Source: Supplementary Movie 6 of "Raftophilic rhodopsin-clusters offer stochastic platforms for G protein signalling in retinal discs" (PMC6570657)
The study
The authors use near-infrared fluorescence imaging to follow how phototransduction proteins (rhodopsin, the G protein transducin and its target enzyme PDE6) and lipids move and are distributed in native disc membranes of bullfrog (Rana catesbeiana) rod photoreceptors.

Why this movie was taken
It shows PDE6, for comparison with rhodopsin, transducin and a lipid. Rod outer segments were broken into short fragments; one disc, about 8 µm across, exposed at the lower end of a fragment is viewed from below on a TIRF microscope with a highly inclined 750-nm laser. PDE6 is probed with Fab′ fragments of an anti-PDE6 antibody carrying the dye HiLyte Fluor 750, at about 30 nM in the matching figure (many molecules at once). Single greyscale panel; brighter means more labelled PDE6. The methods give 30 frames per second; the printed clock runs from 0 to 4 sec. The scale bar is unlabelled, probably 2 µm as in the matching figure. The movie's light and GTP conditions are not stated.

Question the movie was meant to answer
Where is PDE6 on the disc membrane, and does it move?

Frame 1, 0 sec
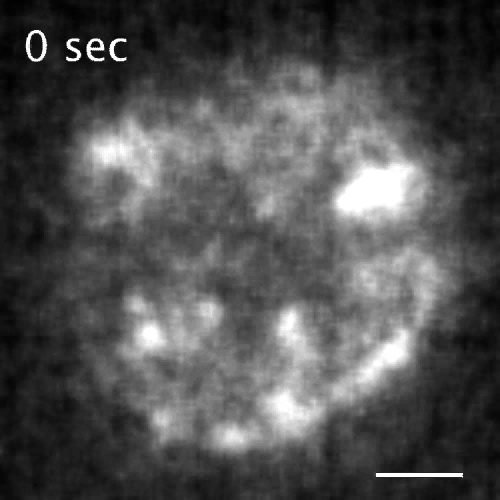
A rod outer segment is a stack of flattened membrane discs, and this is the exposed end disc of a broken frog fragment. Light-activated rhodopsin makes transducin exchange GDP for GTP; transducin's alpha subunit then relieves the inhibitory gamma subunits of PDE6, which hydrolyses cGMP so that channels in the plasma membrane close. PDE6 is held on the cytoplasmic face by lipid tails on its catalytic subunits, so it could in principle slide sideways, and how quickly it meets transducin depends on where it sits and how freely it moves. The Fab′ has a single binding arm, so it should not crosslink PDE6 by itself.

At the start, labelled PDE6 is spread very unevenly. It is dense in micrometre-sized patches, mostly toward the disc margin, including a very bright patch on one flank and a band following the rim, while the central membrane carries a weaker, mottled signal. Short arms reaching inward from the rim might follow incisures, the clefts that divide frog discs into lobes, but that is a guess. The patches could be real PDE6 clusters, or they could reflect uneven antibody access, folded membrane or uneven inclined illumination. One frame cannot show whether they hold still or exchange molecules, and the light and GTP state is unknown.

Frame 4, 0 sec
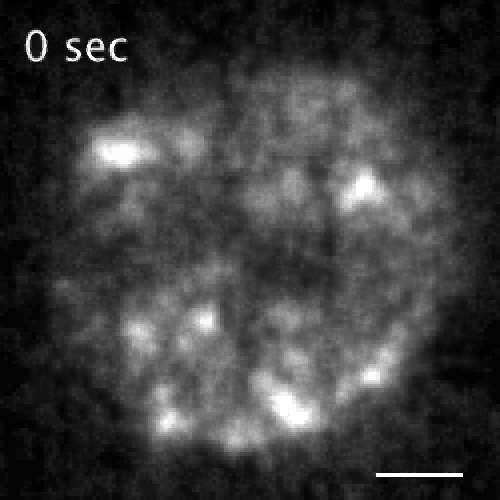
Labelled PDE6 is redistributing on the disc membrane in well under a second, as the clock still reads 0. The large flank patch shrinks step by step to a small triangular remnant, while the patch on the opposite flank draws together into a compact spot that dips and then regains its peak. A spot in the lower interior also sharpens. The disc outline stays in place, so the whole fragment has not simply drifted. The disc dims overall by about a quarter, but roughly half of that loss is a haze that also fades outside the disc, so it does not report PDE6 leaving the membrane. Bleaching could contribute to the rest, but it would not sharpen some patches as others fade.

Probably PDE6 molecules slide laterally and gather only briefly, at sites that partly persist: the lower margin stays rich and the centre poor. With diffusion near 1 µm²/s, in the range that models of phototransduction assume for PDE6 (PMC6119862), a molecule could cross much of a patch in this time. Rippling of the membrane in the inclined light, or Fab′ binding and release, could also alter local signal. The inward arm has broken into faint blobs, which weakens my incisure guess.

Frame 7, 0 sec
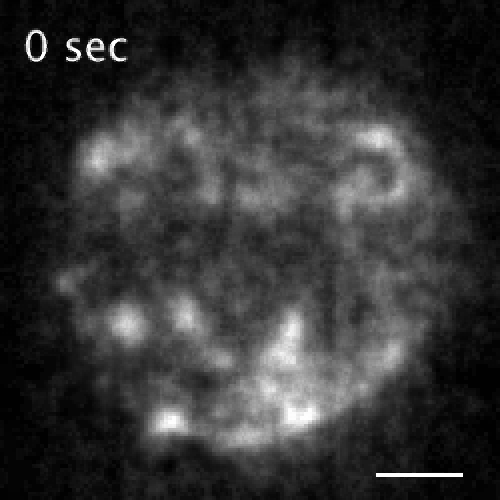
PDE6 keeps regrouping within about a tenth of a second (three steps at 30 frames per second), yet it returns to some of the same places. The compact triangular patch on one flank loosens and gives way to a curved band around a darker gap, and the patch on the opposite flank dims and spreads. Meanwhile an arm of labelled PDE6 builds inward from the lower rim, and a spot on that rim fades and then recovers. Two spots in the lower interior remain, somewhat changed in shape, and the centre stays poor.

At about 1 µm²/s, a molecule would wander roughly 0.6 µm in this time, enough to loosen a micrometre-sized patch. Free diffusion alone should even out a dense population, so the recurring sites suggest brief trapping, perhaps by local lipid or protein composition. Chance grouping of labelled molecules, or membrane rippling, remains possible. The returning arm partly revives the incisure guess, though its shape still shifts.

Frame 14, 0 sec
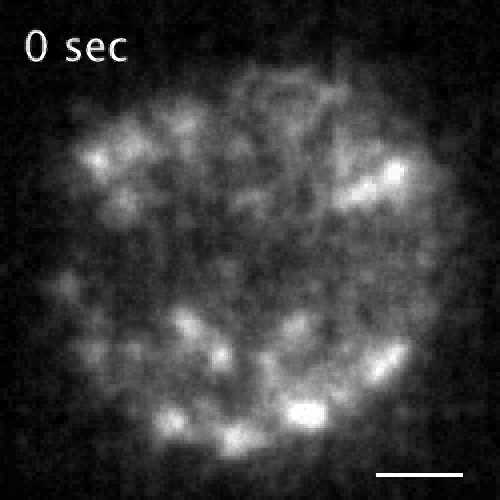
PDE6 keeps entering and leaving a limited set of preferred sites over about a quarter of a second, while the membrane between them stays poor. The inward arm above the lower rim nearly vanishes, returns, briefly becomes a dense short rod and then thins to a weak spot. The curved band on the flank breaks into spots that end as a short bright bar, and one interior spot near the opposite margin is largely lost. A dense patch on the lower rim persists throughout, though its shape changes.

The repeated return to the same places supports short-lived trapping in fixed regions over chance grouping. The rod appears and fades within single steps of about 30 ms, when a molecule at 1 µm²/s wanders about 0.35 µm. That is comparable to the width of such a feature, so a few labelled molecules wandering in and out could make it flicker this fast. Membrane undulation in the inclined light remains possible, but nothing here reports it. Some of this flicker is therefore probably molecules passing through, with little net redistribution.

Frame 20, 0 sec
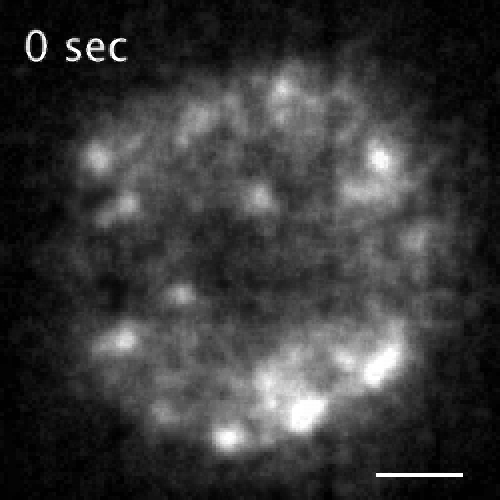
PDE6 stays concentrated toward the disc margin over about 0.2 s, but individual gatherings inside it last only tens of milliseconds to a few tenths of a second. At the inner end of the former arm, labelled PDE6 condenses within one step into a compact spot, holds for about two frames and then disperses. Afterwards a broad wedge against the lower rim fills in, spreading between two persistent rim patches. The paired interior spots dim and leave one, while another spot emerges nearer the centre. The bar on the flank weakens, partly recovers, then splits into a spot and a faint band.

Such mixed lifetimes fit mobile PDE6 held briefly at sites of different strength, with the rim patches most retentive. The spot's loss and the wedge's filling, about 1 µm apart, are too fast for one group to have slid across at 1 µm²/s, so local capture and release, or membrane undulation, is likelier. The detached spot and shapeless wedge count against my incisure guess.

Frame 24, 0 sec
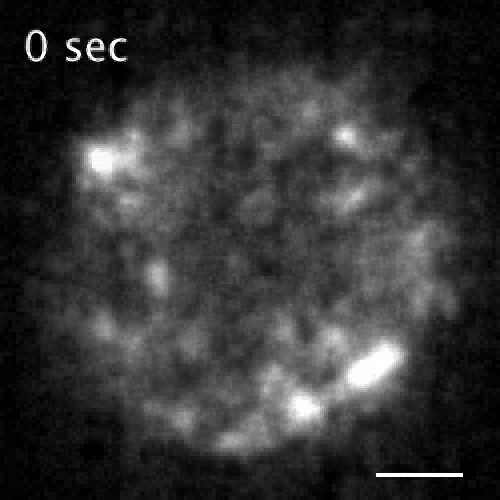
PDE6 near the lower rim gathers into a loop and disperses within about 0.13 s, while the rim keeps its densest patches. The wedge hollows into a ring around a PDE6-poor gap; the ring's inner arc and rim side then brighten, and within one or two further steps the inner arc breaks into faint spots. The lateral patch on the lower rim ends brighter, stretched along the rim, while its neighbour nearer the lowest point fades. On the upper flank above it, the former bar loses PDE6. Across the disc, the patch on the far flank strengthens, and the near-central spot is largely lost.

One interior spot does not simply switch off: it shifts outward by about 0.6 to 0.7 µm over successive frames, changing shape. A single molecule at 1 µm²/s would wander about that far, so this may be a few molecules, or a loose group exchanging members. My fixed-site trapping account was therefore too simple, as some gatherings also move. The ring might mark a small membrane bulge in the inclined light, or PDE6 excluded from a local domain.

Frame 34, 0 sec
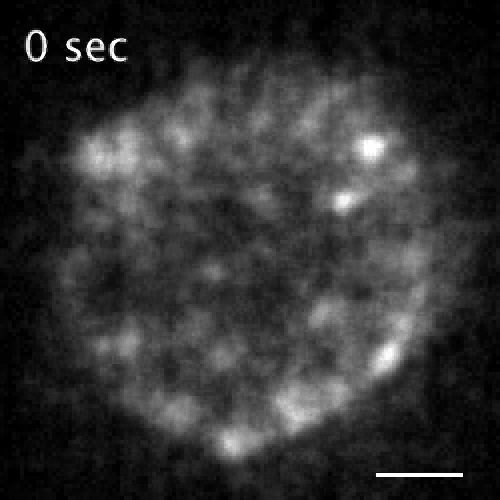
PDE6 repeatedly disperses and regathers at the same stretch of the lower rim over about a quarter of a second. The patch there spreads into a dim, broad area within one step, is compact again in the next, thins into a chain along the rim, condenses into two spots, then loosens inward. Its denser neighbour on the rim holds through most of this, then shrinks and dims only at the end. The patch on the far flank also persists before fading late.

On the upper side, two spots fade, PDE6 forms one elongated gathering, and two compact spots re-emerge, the outer one displaced toward the margin. These gains argue against bleaching alone. The isolated interior spot that had been shifting outward is gone within one step, so it was not a durable cluster.

Regathering so soon at one place favours local capture of mobile PDE6, perhaps by lipid or protein composition. Refilling in one step of about 30 ms would need molecules from within roughly 0.35 µm at 1 µm²/s, which a PDE6-rich rim could supply; membrane undulation is possible but not shown.

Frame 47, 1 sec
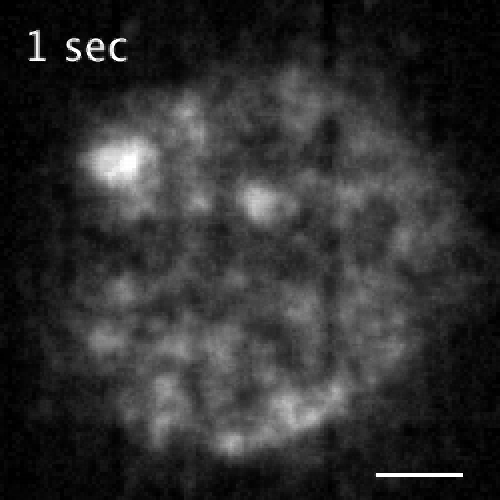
PDE6 is gathering again at the far-flank site, which had dimmed without emptying, and this time it stays dense there for roughly 0.4 s. The site brightens early, then PDE6 regroups within it, from one core to two, a short bar, one core and finally a broader patch. Free diffusion at 1 µm²/s would carry molecules about 1.3 µm in that time, roughly the patch width, so PDE6 there is probably held back or steadily replaced by newcomers.

The two upper spots on the opposite side loosen and are largely lost. A site nearer the centre condenses PDE6, nearly empties, then refills, so recurrent capture is not confined to the margin. The lower rim keeps a PDE6-rich band, with a compact patch forming repeatedly at its lowest point, but its strong lateral patch stretches along the rim and has faded by the end. I earlier called rim patches the most retentive; retention evidently varies with time as well as place. The outline on that side shifts by only about 0.2 µm, within its usual frame-to-frame scatter, so a flexing edge does not explain the lateral patch's loss.

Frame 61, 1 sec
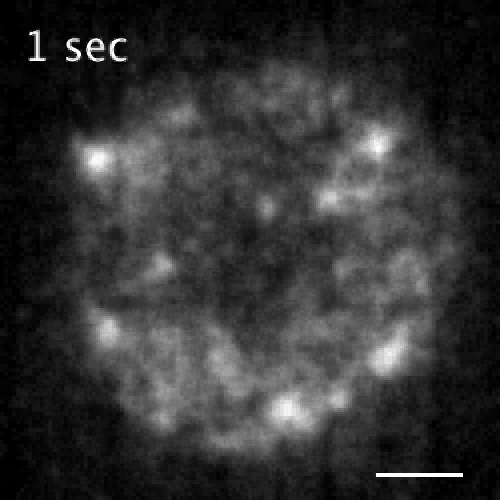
PDE6 is held at the far-flank site for about another 0.4 s, so this gathering has now lasted about 0.8 s. The broad patch narrows, briefly splits into two cores and ends as one compact spot about 1 µm wide. Free molecules at 1 µm²/s would wander about 1.8 µm in that time, so PDE6 there is probably restrained or continually replaced. The site nearer the centre also keeps PDE6 in place, though its pool changes shape and dwindles.

On the opposite upper side, PDE6 forms a short bar for a moment, disperses into haze, regathers unevenly and ends as two spots joined by a faint arc, close to where a pair sat before. A patch on the lower lateral rim builds over roughly 0.2 s and persists, slow enough for diffusion and capture to fill it. Both support preferred sites over chance grouping. These recoveries come without any clear shift of the disc edge, which gives membrane flexing little support. A new interior spot on the far-flank side, seen only at the end, may be transient.

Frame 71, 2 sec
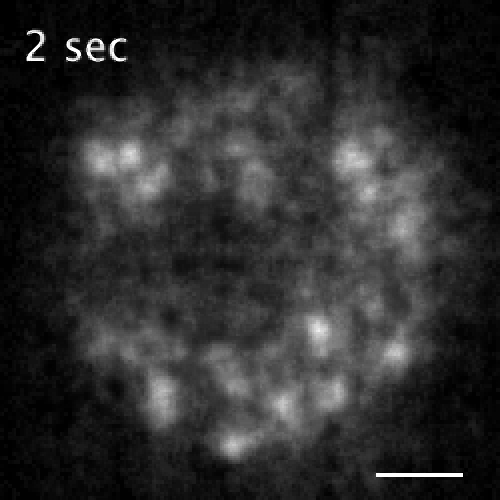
PDE6 still occupies preferred sites over roughly a quarter of a second, but its occupancy of the lower rim and interior fluctuates much faster than at the far flank. The far-flank site keeps PDE6 throughout, though its pool goes from one core to two and ends as three neighbouring spots spreading inward. That looks like restrained molecules slowly leaking out.

The densest lower-rim patch condenses, disperses within one step, re-forms at the same place and then loosens. The near-central site, which had dwindled, brightens, fades and brightens again nearly in step with it. The two lie almost 5 µm apart, far beyond exchange by diffusion, so a shared membrane flexing might link them, but two cycles can easily coincide by chance. The interior spot that had just appeared on the far-flank side flares once more and is lost, so it was transient. Another lower-rim patch on the far-flank side appears abruptly while both other sites are weak, vanishes and returns, which argues against uniform dimming or bleaching. Opposite, the paired spots break up and PDE6 spreads down the margin, gathering there into one of the disc's brightest spots for about two steps before it fades.

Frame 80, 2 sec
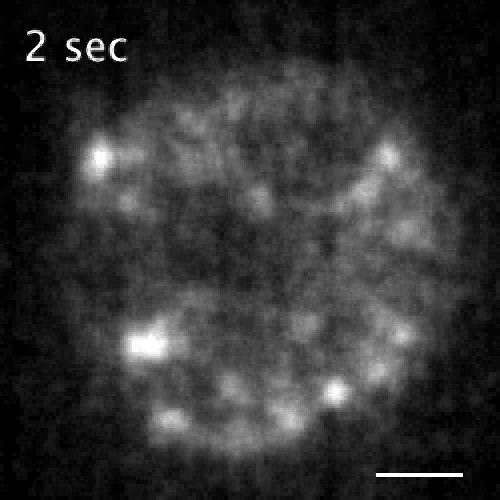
PDE6 is gathering at a new dense site just inside the lower margin on the far-flank side, over roughly a quarter of a second. It flares there as a short bar for one step, falls back to haze, then builds through two spots and two broader patches into one of the brightest patches on the disc. A molecule at 1 µm²/s would wander about 1 µm in that time, so diffusion with capture could supply it.

At the far-flank site PDE6 draws back from three spots into one core, briefly surrounds a poor gap, then condenses again, so the spreading I called slow leakage was reversible. That fits restrained molecules regrouping within a small region. Opposite, a margin spot also persists.

The lowest rim patch peaks, then disperses into a faint band within two steps, and its neighbour nearly vanishes and returns within two. The near-central site nearly empties while the lowest rim is dense, then refills as that rim fades. Distant sites thus change independently, so shared flexing gains no support; local undulation remains possible for the fastest flicker.

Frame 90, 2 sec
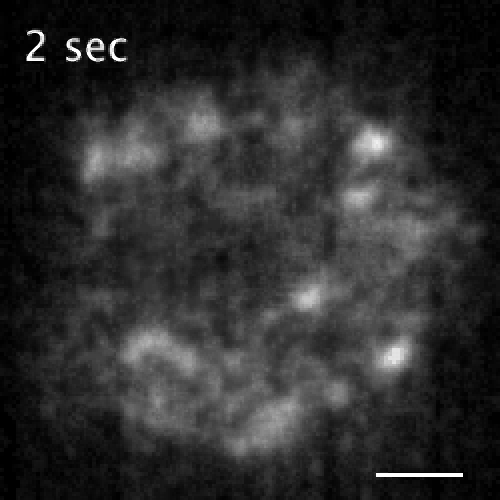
PDE6 is escaping from the new dense site just inside the lower margin, so capture there is at best brief. The patch narrows to one compact spot, loosens and is faint after about 0.13 s. A molecule at 1 µm²/s would wander about 0.7 µm in that time, so diffusion can explain the loss. PDE6 later returns there as a broad arc rather than a compact patch.

The far-flank site still keeps PDE6, now as a chain stretching inward along the upper margin. Opposite, a pair of margin spots blurs into a diffuse band and then re-forms close to its old places, again favouring preferred sites.

An interior spot above the lower rim, close to where the inner end of the early arm had been, appears, vanishes, returns at the same place and brightens, then shifts about 0.6 µm toward the centre within roughly 0.1 s. Diffusion of a few molecules could do this, though members may be exchanging. The spot brightens while several rim patches fade, so general dimming or bleaching cannot explain the changes.

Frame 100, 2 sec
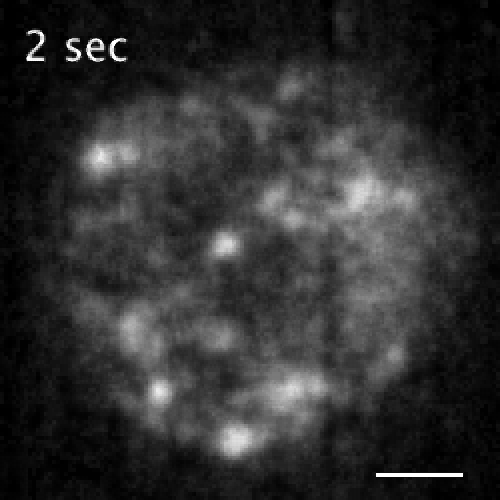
PDE6 still regathers at preferred sites over about a quarter of a second, and the far-flank site is again the most retentive. The chain there draws back toward the margin and ends as a compact spot with a weaker neighbour, so its inward spread was reversible.

Nearer the lower margin, the arc condenses into a dense patch within one or two steps and disperses in the next. A compact spot then forms closer to the rim, fades and returns at the same place within about 0.1 s. Such cycling is at the fast end for diffusion, but a few labelled molecules wandering through a compact spot could produce it; membrane undulation is possible and not shown.

PDE6 also gathers in the usually poor centre. The near-central site that held PDE6 about a second earlier fills abruptly, then brightens and dims repeatedly in place, and a second spot condenses about 1.2 µm away at the end. The interior spot above the lower rim slips outward and fades. Opposite, the margin pair disperses into haze before PDE6 refills mainly the inner position, which favours local recapture over bleaching.

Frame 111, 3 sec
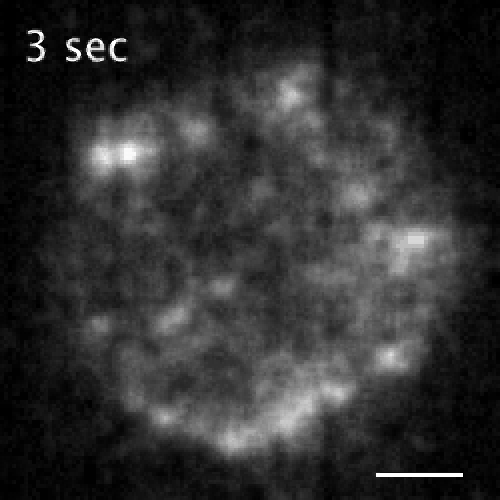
PDE6 stays concentrated at the far-flank site for another third of a second, yet shifts its balance within it. Two neighbouring spots, about 0.6 to 0.7 µm apart, stay almost in place while the outer one dominates, then both dim, and finally the inner one becomes brighter. I had treated this as one pool, but two adjoining sites may fill independently or exchange PDE6.

Opposite, the inner margin position weakens while PDE6 builds farther down the margin over about 0.2 s, slow enough for lateral diffusion and capture. An upper-margin site also fills, fades and refills.

The central spot that condensed last is gone within two steps. PDE6 then returns to the near-central site about 1.2 µm away, stays roughly 0.15 s and fades, so retention in the centre is brief but recurs at the same place. The compact spot near the lower rim vanishes, then returns in one step, as chance arrival of a few molecules or local recapture could produce. The lower rim ends as a nearly continuous PDE6-rich band, again favouring the margin.

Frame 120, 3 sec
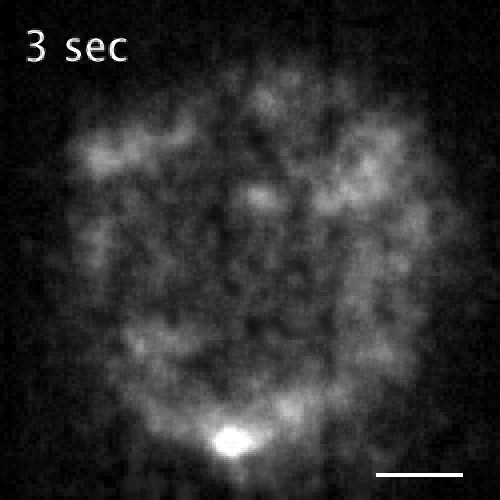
PDE6 is collecting at the lowest point of the rim, which over about 0.3 s becomes the densest patch on the disc. A compact spot forms there within two steps, stretches along the rim and weakens, then recondenses and grows to nearly 1 µm wide. The adjoining rim band loses its own bright cores meanwhile, so it may supply some of this PDE6. A molecule at 1 µm²/s would wander about 0.6 µm in the final 0.1 s, so capture from nearby is plausible.

The far-flank site holds its pair, weakens and recovers, then spreads into a dim chain, so retention there is long but varies. Opposite, the margin spot disperses while PDE6 collects in a broad patch higher up, and a central spot strengthens in place. Gains alongside losses again argue against bleaching or uniform dimming.

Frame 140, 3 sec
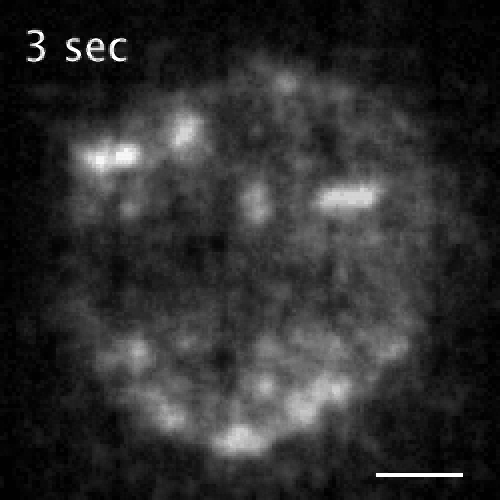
PDE6 leaves the lowest rim patch within about 0.1 s but gathers there again in the next step, holds for roughly 0.1 s, then thins to a weaker spot that persists and rebrightens later. Just to the side, PDE6 builds as a wedge that opens into a hook around a PDE6-poor gap before fading, and both places are filled again by the end. The hook recalls the earlier ring, which favours a recurring local feature there, perhaps a small bulge or an excluding domain.

At the far flank, PDE6 switches between one outer spot and a bar, ending as two bright spots again about 0.6 µm apart, which supports two adjoining sites. Another spot forms farther along the upper margin.

Opposite, the broad patch condenses into a pair, merges and dims, then ends as a short, bright bar. The near-central site holds PDE6, empties, then refills nearly in place, and a second central spot lasts about 0.1 s and briefly reappears. Recapture is likely at the first; chance grouping could produce the second. Strong gains this late again argue against bleaching as the main cause.

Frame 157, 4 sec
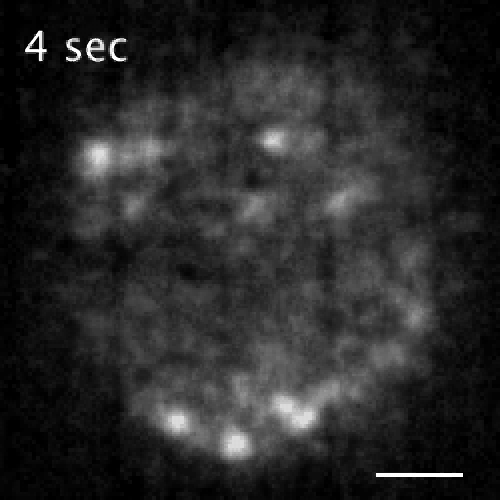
PDE6 keeps returning to the same sites over this last half second or so, most clearly at the lowest point of the rim. The patch there tightens, nearly disperses, then recovers within about 0.1 s and holds to the end apart from a one-step dip. Next to it, PDE6 thins to haze, draws into a nearly continuous rim band and ends as two touching spots.

The far-flank pair alternates between outer dominance and two similar spots, supporting adjoining sites, while its neighbour along the upper margin is lost. The central spot almost vanishes, builds in place over roughly 0.2 to 0.3 s, then fades within 0.1 s. Diffusion with capture could fill it at that pace. Opposite, the bar persists, broadens and disperses. A new spot appears between the upper margin and the centre in the last two steps.

Overall, PDE6 is margin-biased and probably mobile, and it gathers briefly at places that stay fixed for the whole movie. Separate sites fluctuate almost independently, which fits molecules coming and going better than one shared membrane flexing. The movie cannot exclude local undulation or Fab′ exchange, or identify what holds PDE6.

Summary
In a rod disc, light-activated rhodopsin switches on transducin, which relieves inhibition of PDE6 so that it hydrolyses cGMP. PDE6 is anchored to the cytoplasmic face by lipid tails, so where it sits and how it moves affect how soon transducin meets it.

Labelled PDE6 begins unevenly spread, with a large flank patch, a rim band and a poorer centre (0 s). The flank patch breaks up in well under a second, and PDE6 then gathers and disperses over tens to hundreds of milliseconds while the disc outline stays put. It returns to recurring places: the far-flank site opposite that patch, which stays denser than its surroundings for the whole movie; the lowest rim point, compact early in the second at 1 s, spread out later in it, and compact again at 2, 3 and 4 s; and a site near the centre, which fills and empties repeatedly. Each third of the movie gives nearly the same map of favoured places, more alike than free diffusion would leave them. Diffusion with brief holding probably explains this. Even one-step appearances do not require membrane undulation, because a few molecules at 1 µm²/s can enter or leave a compact spot in 30 ms. Disc signal falls by about half. Part of that is an early haze that also fades outside the disc; bleaching or Fab′ loss may explain the slower part.

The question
The movie answers this partly. Location is fairly clear: PDE6 is uneven, averaging roughly 1.5 times more in a zone 0.5 to 1.5 µm inside the edge than at the centre, with short-lived spots inside. In dark-adapted rat rods, electron microscopy also found PDE6 concentrated near the disc edge, moving inward after light with GTP (PMC2610287); the light state here is unknown. Uneven antibody access, illumination or membrane folding could exaggerate the pattern. Companion movies of this study with other labels include discs with a rich centre, so this kind of imaging does not always favour the margin.

Movement is likely. Patches gain while others fade, some interior spots shift about 0.6 µm over successive frames, and correlated brightness spreads outward and decays over 0.1 to 0.3 s, as lateral diffusion would make it. The spread suggests an apparent rate of a few tenths of a µm²/s. This is a rough ensemble figure that includes time held at sites; a phototransduction model assumed 1.2 µm²/s for mammalian PDE6 and knew of no direct measurement (PMC6119862). No single molecule can be followed. Separate sites fluctuate almost independently, which argues against whole-disc flexing, but local undulation and Fab′ exchange remain possible. The movie shows transient gathering at lasting places, not what holds PDE6 there.

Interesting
1. PDE6 regathers at sites that keep their place for over 4 s, although a free molecule at 1 µm²/s would wander about 4 µm. They could be lasting lipid or protein domains that hold changing members, or fixed places of better antibody access. I am confident the sites recur and unsure why. Sparse single-molecule tracking alongside a membrane dye would separate these; cholesterol depletion would test lipid domains.

2. The far-flank site often resolves into two spots about 0.6 to 0.7 µm apart whose dominance varies. They may be neighbouring traps, but their signals tend to rise and fall together, partly because they blur into each other, so exchange between them is not supported. My confidence in two traps is low to moderate. Tracking molecules between them, or bleaching one spot, would test exchange.

3. Near the lower rim, PDE6 twice surrounded a poor gap, as a ring and later a hook. This might be an excluding domain, a bulge or an incisure end. My confidence is low. Two-colour imaging with rhodopsin or lipid, then electron microscopy of the same disc, could distinguish these.

